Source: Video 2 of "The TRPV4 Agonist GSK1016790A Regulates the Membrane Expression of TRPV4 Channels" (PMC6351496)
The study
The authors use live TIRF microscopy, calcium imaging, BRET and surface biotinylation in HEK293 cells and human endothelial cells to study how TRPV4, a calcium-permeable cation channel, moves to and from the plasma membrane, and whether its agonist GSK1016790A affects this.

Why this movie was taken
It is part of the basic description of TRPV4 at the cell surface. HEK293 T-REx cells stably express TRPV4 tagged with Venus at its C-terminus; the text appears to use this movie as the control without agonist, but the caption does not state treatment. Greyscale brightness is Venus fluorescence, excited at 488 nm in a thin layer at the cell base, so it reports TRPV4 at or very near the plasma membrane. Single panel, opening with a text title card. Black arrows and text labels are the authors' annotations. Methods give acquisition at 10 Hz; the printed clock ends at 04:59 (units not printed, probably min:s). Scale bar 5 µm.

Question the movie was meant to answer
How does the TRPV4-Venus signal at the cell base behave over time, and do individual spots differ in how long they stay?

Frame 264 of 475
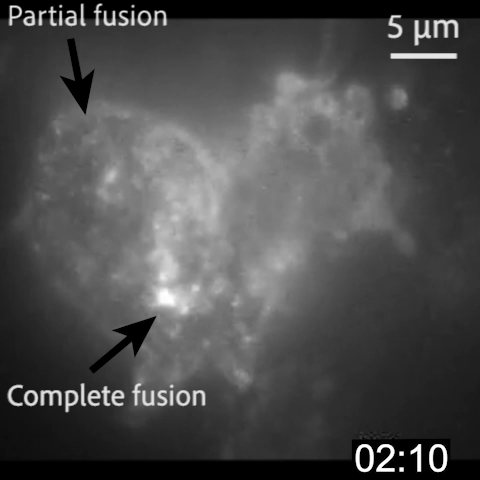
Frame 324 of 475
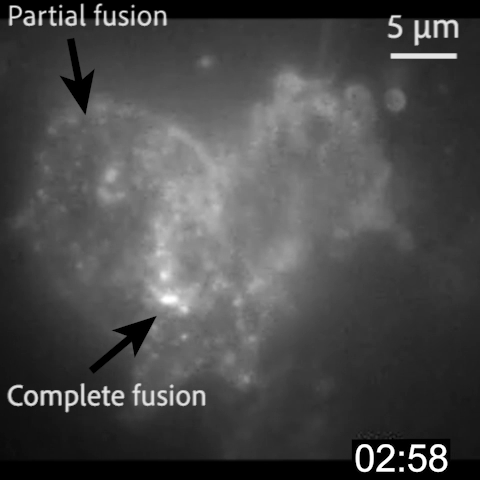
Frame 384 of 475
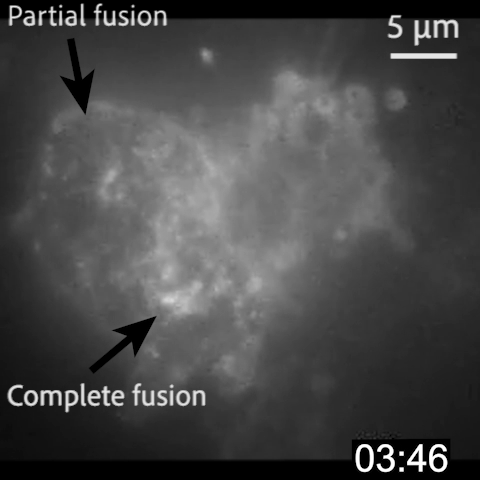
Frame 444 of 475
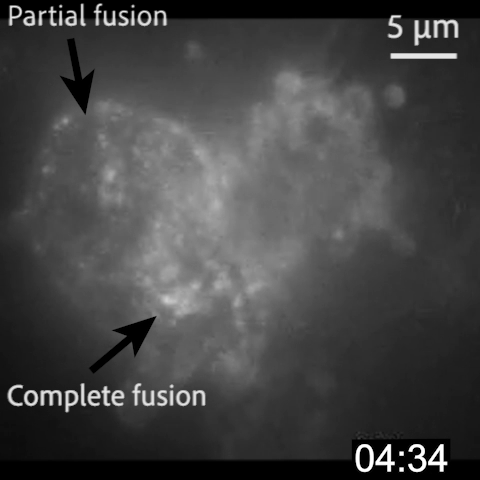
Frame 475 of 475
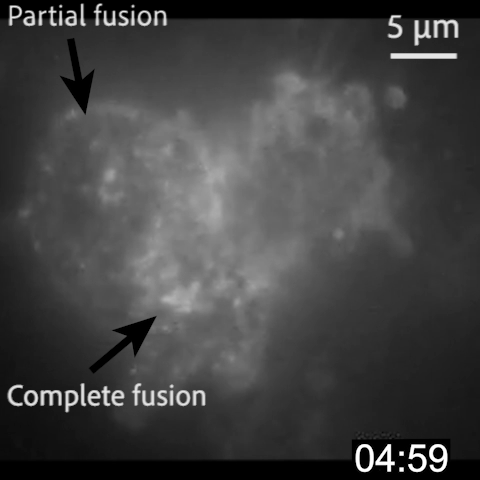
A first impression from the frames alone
A TRPV4-rich band builds over minutes, then dims in one step within about 3 s. Seen: the cluster and the band behind it strengthen gradually from about 00:28 to 02:10 and are still strong at 03:32. By 03:43 the bright core and band are much weaker. My notes place the loss at 03:37 to 03:40 over roughly 3 by 8 µm, with no gain beside it and no step in the mid-cell cluster or the right cell. Established: one vesicle emptying should affect a submicron spot, and TIRF brightness falls steeply with height. Inference: the slow build and sudden loss suit a stretch of membrane that settles and then peels off the glass, or a large channel-rich compartment held near the membrane and then released. Neither is what the 'complete fusion' label describes. Coordinated fusion of many carriers is possible but would need channels to spread undetected.

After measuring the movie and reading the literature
The sudden dimming is probably a light streak
A bright band of ion-channel signal at the base of one cell really does dim within about three seconds, but the lost brightness forms a straight stripe that runs past the cell's edge, so the laser lighting most likely changed rather than the channels.

The cause cannot be proved from this video: no beam direction, membrane dye or raw 10 Hz data is available. What follows concerns one event in one cell.

The event is real. Over about two minutes the TRPV4 cluster at the lower edge of the left cell, and the band above it, brightened relative to the neighbouring cell. Between printed 03:36 and 03:40 the band lost about 9% of its raw grey level and the spot above the core about 14%, while the right cell, background and mid-cell cluster hardly changed. It is the largest coherent loss in the movie, without image shift or a resolvable front. The brightest core was already fading and fell only about 7% in the step.

Fusion of carriers should make puncta vanish and spread. They stayed in place, at about three quarters of their contrast. That suits either lifting membrane or changed lighting.

The shape favours lighting. The lost signal is a stripe about 11 by 3 um, its axis 4 degrees from image vertical. It crosses the upper cell and continues past its edge, where brightness falls about 2% in the same seconds, including in rows clear of a floating particle. At 9-11 um from the band the loss is upward, not in the other six sectors that could be measured. The earlier gain has a similar footprint (correlation 0.81). Small brightness fluctuations covary most strongly along the vertical at 42 of 88 seed points, both before and after the step, against about 15 expected by chance.

Several results weaken this. A first off-cell test was not significant, a non-stripe column reached a similar score once, loss is uneven along the stripe, and near the band it also runs downward. The covariation is weak, and 46 of 88 seeds did not favour the vertical. Only 2 of 6 elongated changes at other times were near vertical. None of four other TIRF movies shows a matching step or the same column preference at 6 um, though the step test had low power.

Stationary-beam TIRF is known to give streaks where cell structures perturb the laser (PMC4550233). My inference, about 70%, is that a structure near the lower edge, not seen here, redirected excitation and then shifted. Membrane lifting, alone or together with this, remains possible.

The paper shows this cluster as 'complete fusion' in Figure 4A at 43-103 s and does not mention the later drop. Part of that growth may be lighting; how much is untested. Rotating the beam, with a membrane dye, would decide. I file it as a probable artefact and a caution, not new TRPV4 biology.

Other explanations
1. Ventral membrane peeling from the glass as sole cause, about 16%. For: puncta dim in place, loss strongest near the cluster, weak off-cell part. Against: straight stripe close to the image axis, synchronous off-cell component, column-wise covariation. A small local lift may coexist with, or have caused, the change in the streak; not tested. 
2. Large channel-rich compartment leaving the evanescent field, about 7%. For: uneven loss. Against: puncta pattern survives (0.91); direction and off-cell extension. 
3. Coordinated fusion of many carriers, about 2%. Against: same-second loss over roughly 7-10 um, no time-locked outward spread, puncta remain. Gains of about 10 units at four places to the right (x197-255) are gradual. 
4. Global laser, focus, bleaching or drift change, about 2%. Against: right cell, background and mid-cell cluster almost flat, registration zero. 
5. Codec or duplicate-frame effect, about 3%. Against: spans several unique frames and persists. Codec blocks were not modelled.

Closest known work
Nearest: PMC4550233 (passages opened), Spinning-Spot Shadowless TIRF: organelles of differing refractive index perturb stationary-beam TIRF, giving marked streaks and shadows from the laser side. Same: directional streaks over cells at 488 nm. Differs: here one streak-like stripe builds and then ends within about 3 s, in a TRPV4 trafficking movie. What is left as new is only this instance and the caution for Figure 4A. 
PMC6704125 (passages opened): speckle and fringes of static beams removed by azimuthal scanning; related, no sudden change. 
PMC4285862 (passages opened): TIRF guide; mentions interference fringes. 
PMC5698423 (passages opened): same group, Venus-TRPV4 HEK293 TIRF, progressive gain after integrin activation; no sudden band loss in the passages read. 
PMC6351496: source, opened.

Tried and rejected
Global brightness, focus, drift and duplicate frames. Travelling front: none resolvable at 1 Hz. Time-locked gain beside the band: only slow, weak gains to the right. Isotropic blur. Off-cell test with longer windows: not significant; shorter windows, and then a particle-free repeat, were. Narrow upward off-cell sector: 12.6 versus null -2.4 +/- 4.4, maximum 8.4. Recurrence of vertical step-like stripes at other times: 2 of 6 elongated regions within 20 degrees, so not shown to recur. Step detector on Videos 3-6: nothing comparable, low power. Searches on TRPV4 TIRF, membrane height and TRPV4 clusters gave no matching case in titles and openings.

